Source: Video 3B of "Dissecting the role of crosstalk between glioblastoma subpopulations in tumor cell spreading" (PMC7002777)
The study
The authors grow two human glioblastoma lines derived from U87, one overexpressing wild-type EGFR (U87EGFRwt) and one expressing the mutant EGFRvIII (U87EGFRvIII), and test how signalling between them, including through the kinase Src, bears on cell migration and spreading.

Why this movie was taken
It is the drug-treated half of a scratch-wound assay; a companion movie shows the untreated co-culture. U87EGFRwt and U87EGFRvIII cells were co-cultured (stated ratio 9:1) on laminin in a 96-well plate, a linear wound was made with a wound-making tool, and 100 nM dasatinib, a Src-family inhibitor, was given. Single panel, greyscale, label-free transmitted-light images from an IncuCyte S3; no fluorescent marker is shown, so the two cell types cannot be told apart by colour. The wound runs horizontally across the field at the start. Images were taken every hour; the printed clock runs from 0 to 24 h. Scale bar 600 µm; field 1.46 x 1.97 mm. Some movie frames are repeats.

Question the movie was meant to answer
How do the co-cultured cells move and arrange themselves, in and around the wound, over a day in dasatinib?

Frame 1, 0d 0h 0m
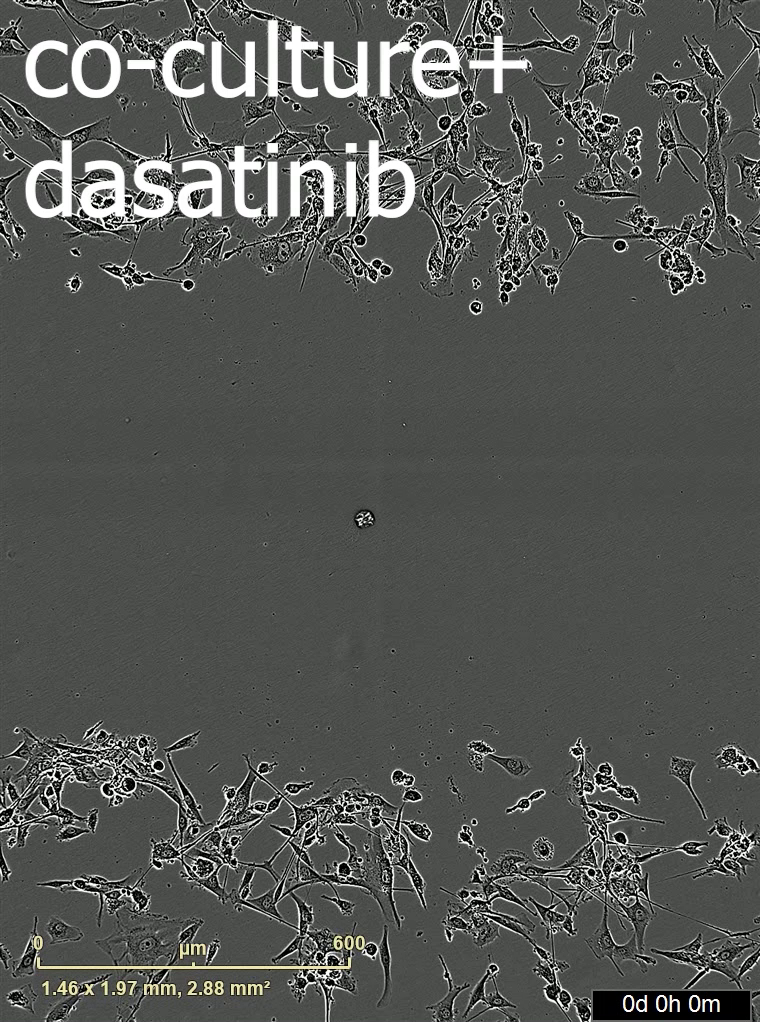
Two glioblastoma populations share a laminin surface here, and a freshly cleared strip gives them somewhere to invade. U87 cells generally migrate as individual mesenchymal cells: integrins grip laminin, focal adhesion kinase and Src drive adhesion turnover and Rac-dependent protrusion, and myosin pulls the rear forward. Wild-type EGFR needs ligand to feed into this machinery, whereas EGFRvIII lacks part of the ligand-binding domain and signals constitutively. In other work, EGFRvIII cells also make IL-6 that activates wild-type neighbours (PMC4310282). Dasatinib blocks Src-family kinases (and Abl, among others), so the experiment asks how much movement and rearrangement survives when that shared node is inhibited.

At time zero the cells have not yet entered the wound, which is almost 0.9 mm across and empty; the round mark in its middle is not a cell, and only a rounded cell or two sit just off the upper margin. The cells form an open network rather than a sealed sheet: spindle and multipolar cells reach toward one another with long, thin processes, a few lie broad and flat with visible nuclei, and some at the margin have a spread, ruffled edge. They are about as well spread as cells in the untreated companion culture, so the drug has not yet visibly acted. Clusters of rounded, refractile cells sit among them; these could be weakly adherent, dividing or wound-damaged cells, and their shape alone does not identify them as EGFRvIII.

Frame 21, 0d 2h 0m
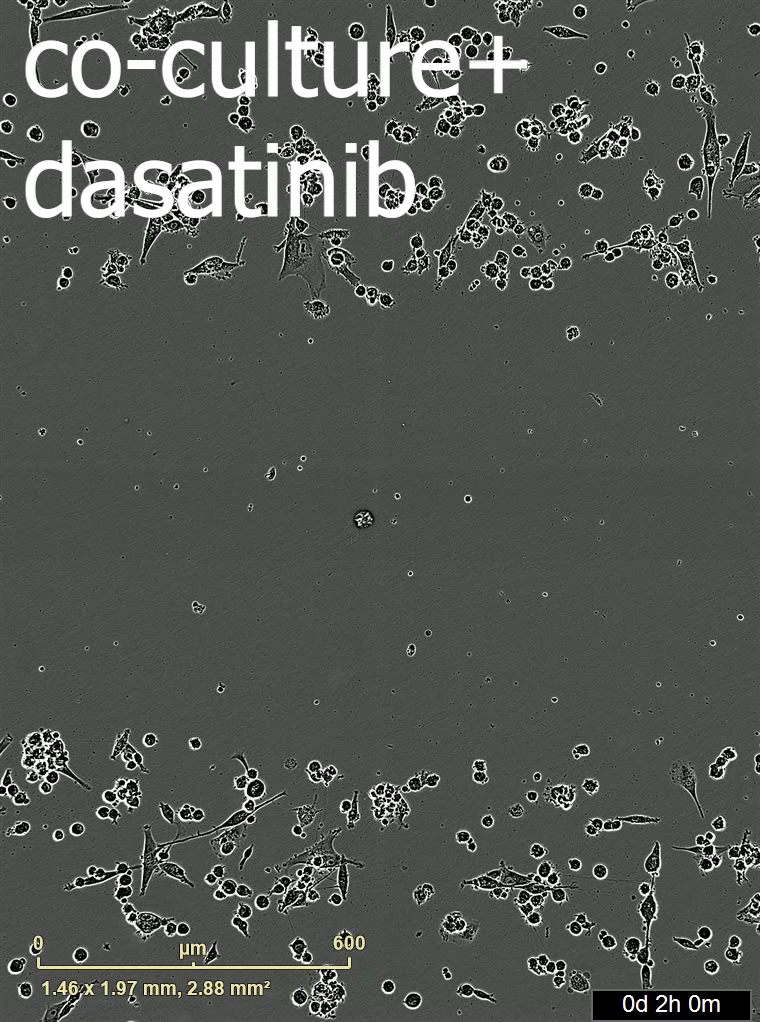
Many cells have loosened their hold on the laminin and pulled in their processes, so the open network has broken up into rounded single cells and grape-like clusters. Most of the rounding came in the first hour; process withdrawal and clumping went on through the second, and the area the cells cover behind the margins has fallen by about a third. Some neighbours have drawn together into tight balls, most clearly at the lower margin. Neither margin has advanced into the wound.

In the untreated companion culture, wounded the same way, cells stay spread over these two hours, and an unwounded co-culture given dasatinib also retracts and clumps early. Wounding alone is therefore a poor explanation, and the drug is the likely cause, though a vehicle control is still needed. In other cells, phosphorylated p130Cas activates Rac and membrane ruffling (PMC2553404), and dasatinib weakens adhesion to laminin in liver cancer lines (PMC3680296). Losing that support would probably let actomyosin tension reel the processes in, while cells that still stick to one another gather into clumps. Rounding alone does not show death. A minority stay spindle-shaped or broad, so adhesion loss is uneven, but these cells cannot be assigned to either EGFR line.

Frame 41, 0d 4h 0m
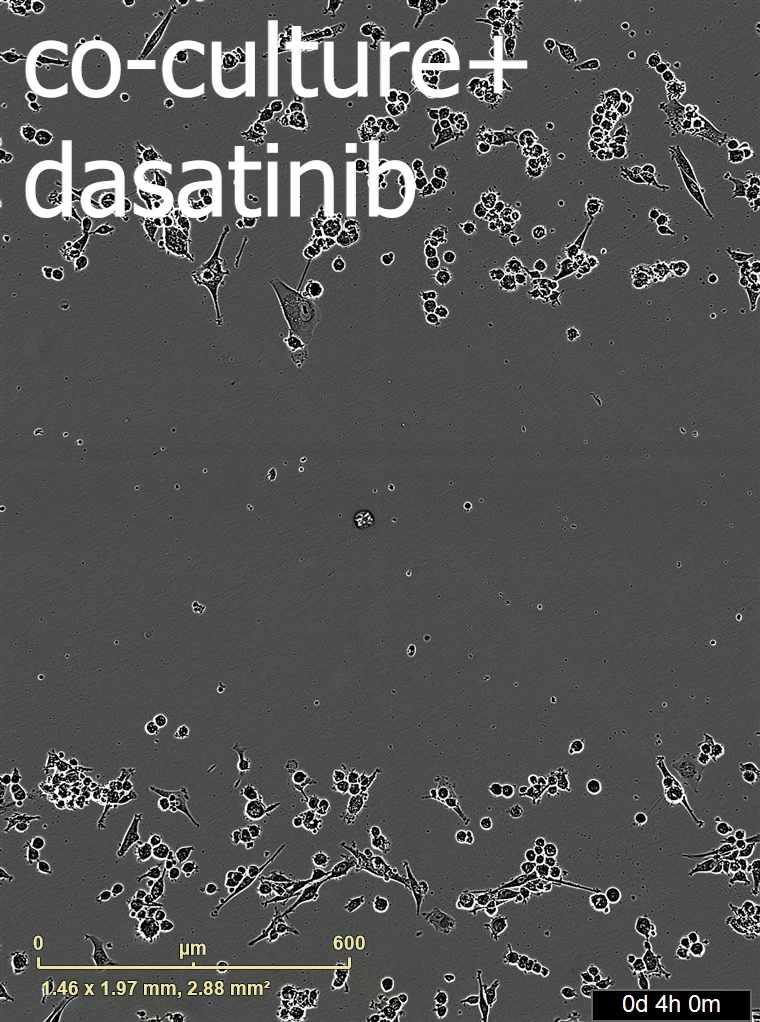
The co-culture is still motile in dasatinib, but most of that movement regroups the cells instead of closing the wound. Rounded cells that were single or in loose groups at 2 h now sit in more compact clumps and chains. Near the lower margin, spindle cells and rounded neighbours form linked strands. Attached spindle cells probably pull rounded ones together through cell-cell contacts, though hourly sampling leaves many identities uncertain.

One broad cell at the upper margin does invade. Its nucleus and leading edge have moved roughly 100 µm into the gap, with a thin process behind it linking back toward a cluster. That fits myosin-driven retraction following protrusion, so at least one cell can still coordinate front and rear. Incomplete Src inhibition or Src-independent Rac signalling could explain this; its EGFR type is unknown.

Both margins otherwise remain nearly in place, whereas the untreated companion culture is already entering its wound on both sides.

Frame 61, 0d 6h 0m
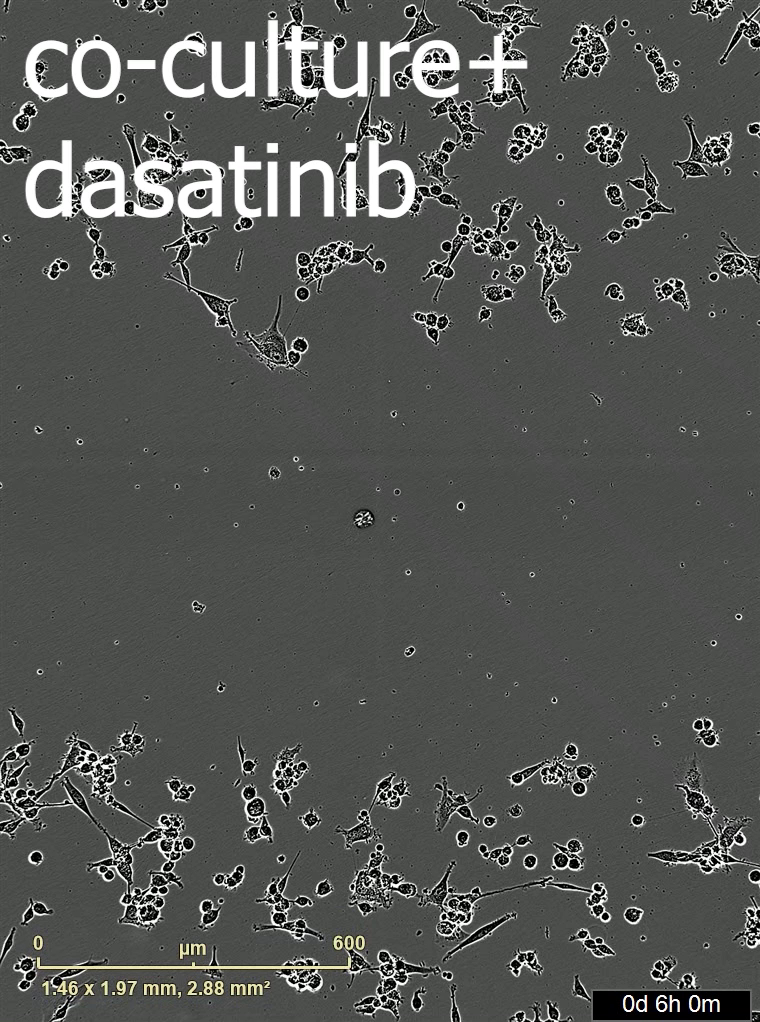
Part of the co-culture is re-spreading, so the early rounding is not a fixed state. Clumps that were compact at 4 h now send out pointed processes. By the lower margin one grape-like cluster has opened into a branched strand of spindle cells, and a cluster farther back is tethered to rounded neighbours by a thin process more than 200 µm long. Many other cells stay rounded and clumped, and the area covered behind the margins has not yet recovered. Partial recovery, presumably in continued drug, fits Src-independent integrin and Rac signalling. Cells getting over wounding stress is a weaker explanation, because untreated cells wounded the same way never rounded.

Groups rearrange from one hour to the next, so cell-cell adhesion, probably N-cadherin, holds cells together without freezing them.

The upper invader strings out behind its front at 5 h, then gathers into a fan with a short tail at 6 h, still beside rounded cells. A neighbouring spindle cell has advanced about 60 µm, linked to cells behind. Entry remains local; most of the wound is still empty.

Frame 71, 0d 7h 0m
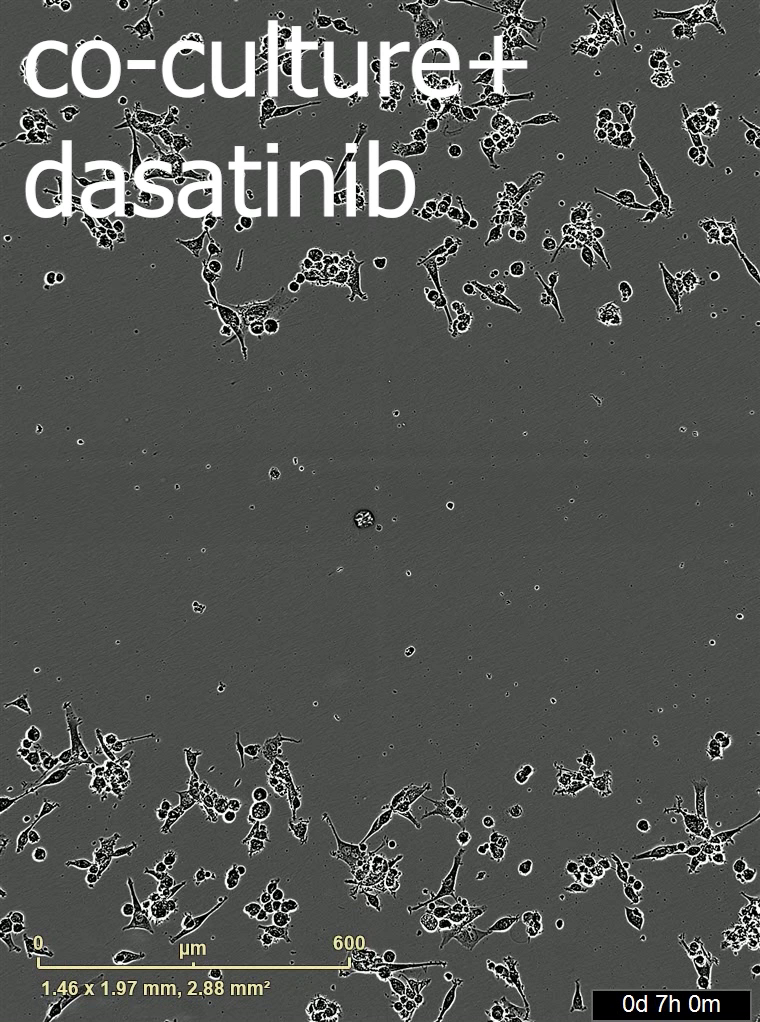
The co-culture is re-spreading further, and the cells are using their regained grip mostly to rearrange. Near the upper margin, two clumps beside the wound have loosened into separate spindle cells and a strand with rounded cells along it, while a clump farther back sends several pointed processes outward. Renewed integrin traction probably now outcompetes cell-cell cohesion in places, though many cells remain rounded and clumped.

Invasion has not persisted. The broad upper invader has drawn back roughly 70 µm and joined its spindle neighbour, whose thin process now reaches farthest into the gap. The rounded cells beside the invader have shifted back with it, supporting my idea that attached cells drag rounded ones. At the lower margin, the 200 µm tether is gone, so that link was temporary.

Protrusion and contraction therefore both work in dasatinib, but direction does not hold. Weakened Src-dependent adhesion turnover could explain this, as could pulling by neighbours. The wound remains almost empty.

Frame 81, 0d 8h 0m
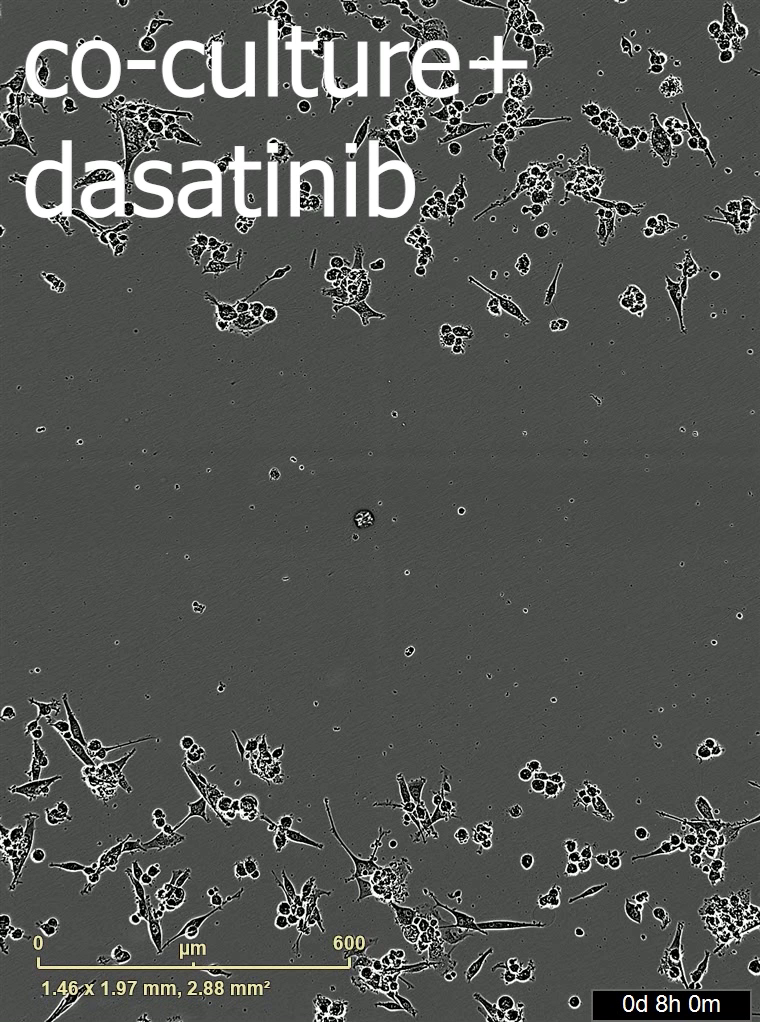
Cohesion and contraction dominate this hour, and the net result at the upper margin is withdrawal from the wound. The group containing the former invaders has lost the thin process that reached farthest into the gap, and a process now points backward instead. Its strand of linked cells to the rear is gone, and its front has receded about 50 µm. Two multicellular clumps nearby probably moved up to 100 µm back and now sit almost touching. That fits renewed laminin adhesion supporting traction between groups, with pulling toward neighbours favoured over the empty side.

Contacts also give way. A strand at this margin has apparently parted, leaving a small rounded cluster at the front about 90 µm from the chain behind, so cells can end up ahead without invading.

At the lower margin, elongated cells have gathered into a many-pointed group, while others extend long processes. My 7 h suggestion that traction was beginning to outcompete cohesion therefore holds only locally and briefly. Neither margin has advanced appreciably.

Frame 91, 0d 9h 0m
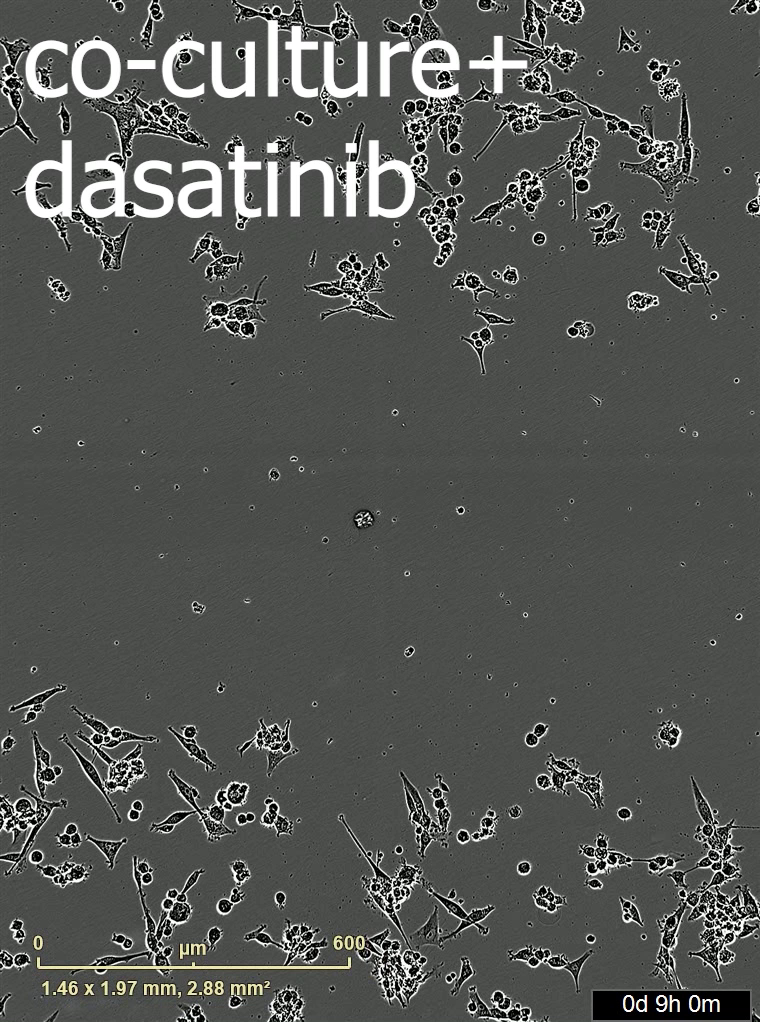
The co-culture both breaks contacts and makes new ones this hour, so neither traction nor cohesion wins overall. At the lower margin, the long strand of linked cells has come apart. A lone three-pointed cell and short spindle groups lie along its former course, and spindle cells have peeled away from a nearby clump. Farther along that margin, groups that were separate have joined into one large branched aggregate, while behind the upper margin rounded cells now form a chain leading to a broad, spread cell. Renewed laminin grip probably lets cells pull hard enough to part weak contacts and also to meet new neighbours.

At the upper margin, branched spindle cells now reach about 40 µm past the previous front, where the detached rounded cluster had been. That cluster may have re-spread, or a nearby spindle cell may have moved in; hourly sampling cannot tell. The former invaders' group has shortened its backward process without re-entering the gap. One elongated cell at the lower front lies mostly along the edge, consistent with motility lacking sustained inward direction.

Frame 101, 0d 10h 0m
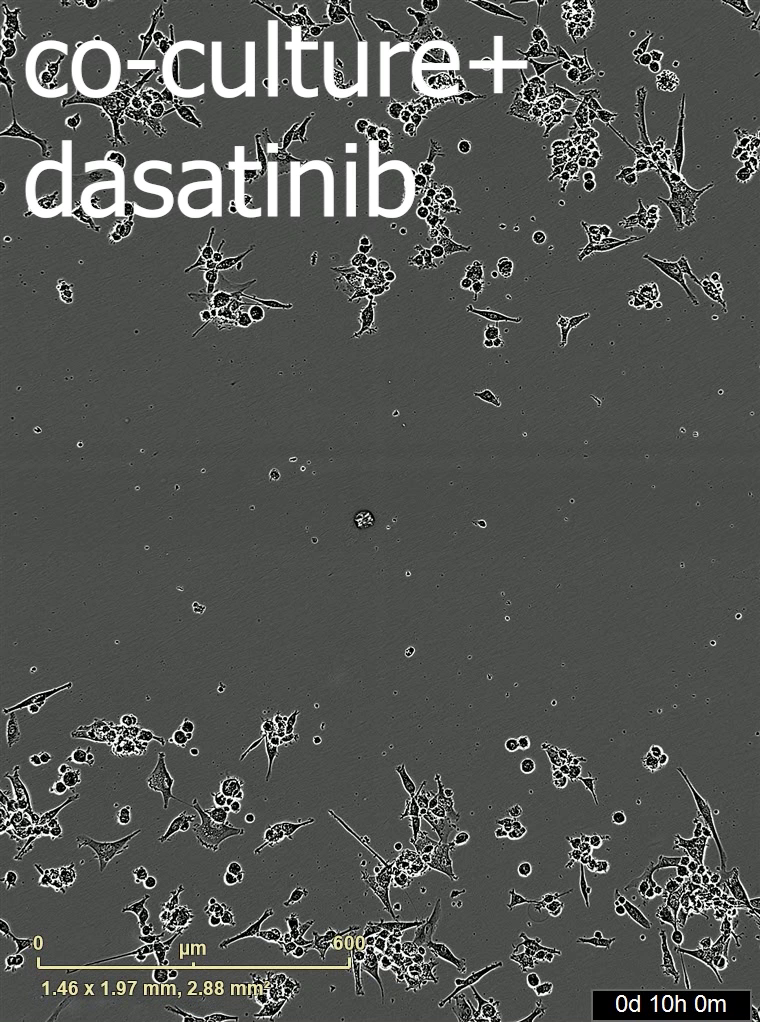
The co-culture regains some single-cell invasion this hour. At the upper front, the branched spindle cell has probably broken away from its rounded partners and crawled about 100 µm into the wound, where a compact spindle cell now sits alone, roughly 60 µm beyond the former process tip. The rounded cells stay behind, so spread cells do not always drag them along. Losing those contacts probably freed myosin contraction to bring up the rear rather than hold it back. Dasatinib at this dose therefore permits full protrusion-retraction cycles, whatever this cell's EGFR type.

Nearby, a rounded group has been replaced by a three-pointed cell, most likely by re-spreading. The broad cell farther back has advanced about 50 µm, becoming star-shaped and partly separating from its rounded neighbours.

Cohesion still wins elsewhere: behind the upper margin two linked clumps have apparently fused into one compact mass, and several spindle cells at the lower front have gathered into a tight aggregate. The wound remains nearly empty.

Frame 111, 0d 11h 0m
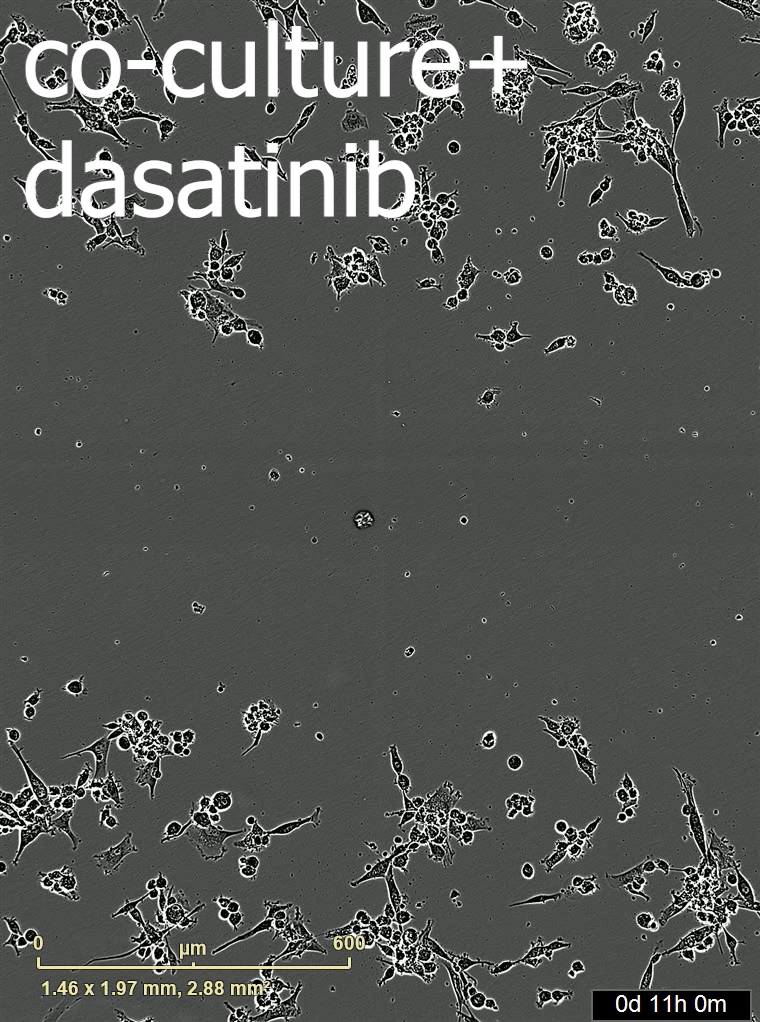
The co-culture regains network-like links this hour while its newest invasion stalls. The lone cell ahead of the upper front has barely moved and has drawn up into a compact, spiky body, so escaping its neighbours was not enough to sustain travel. That limits my 10 h idea that lost contacts free a cell to advance. It has probably lost polarity rather than viability, but shape alone cannot tell.

Behind it, a spindle cell has apparently moved about 40 µm wound-ward and joined its rounded neighbours, while the three-pointed cell has probably shortened into a compact, elongated one. Farther back, the compact mass has put out pointed processes and become bridged to the adjacent cluster. The broad star-shaped cell there appears to have narrowed into a process about 150 µm long, its tip gaining little ground.

At the lower margin, aggregates now join through branched spindle strands. Renewed adhesion thus seems to feed linkage more than wound entry, and both fronts remain nearly stationary.

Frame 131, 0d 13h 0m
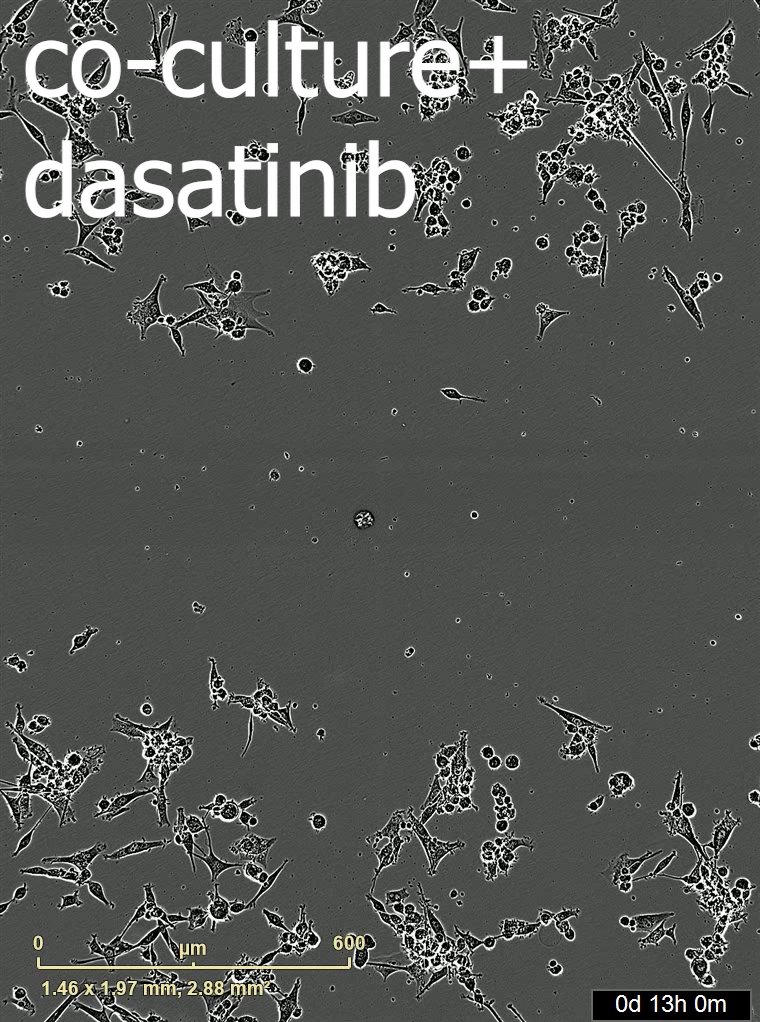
The co-culture cycles between rounding and re-spreading, and at the lower margin one cell now holds its direction. That cell has lengthened into a spindle and crawled about 85 µm into the wound over two successive hours, so dasatinib does not abolish persistent travel in every cell.

The lone cell at the upper front re-spread by 12 h, supporting my guess that it had lost polarity, not viability. It then moved about 50 µm along the wound, gaining little depth: laminin grip and motility returned without inward steering. Another spindle ahead of that margin at 12 h has apparently become a round, refractile cell, through either detachment or mitotic rounding.

The upper group containing the former invaders has flattened sideways, with broad lamellae. Nearby, a rounded clump probably withdrew about 70 µm, while an elongated cell compacted and then re-spread into three points. Several lower clusters have opened into spindles, suggesting adhesion is now loosening aggregates, but most of the wound remains empty.

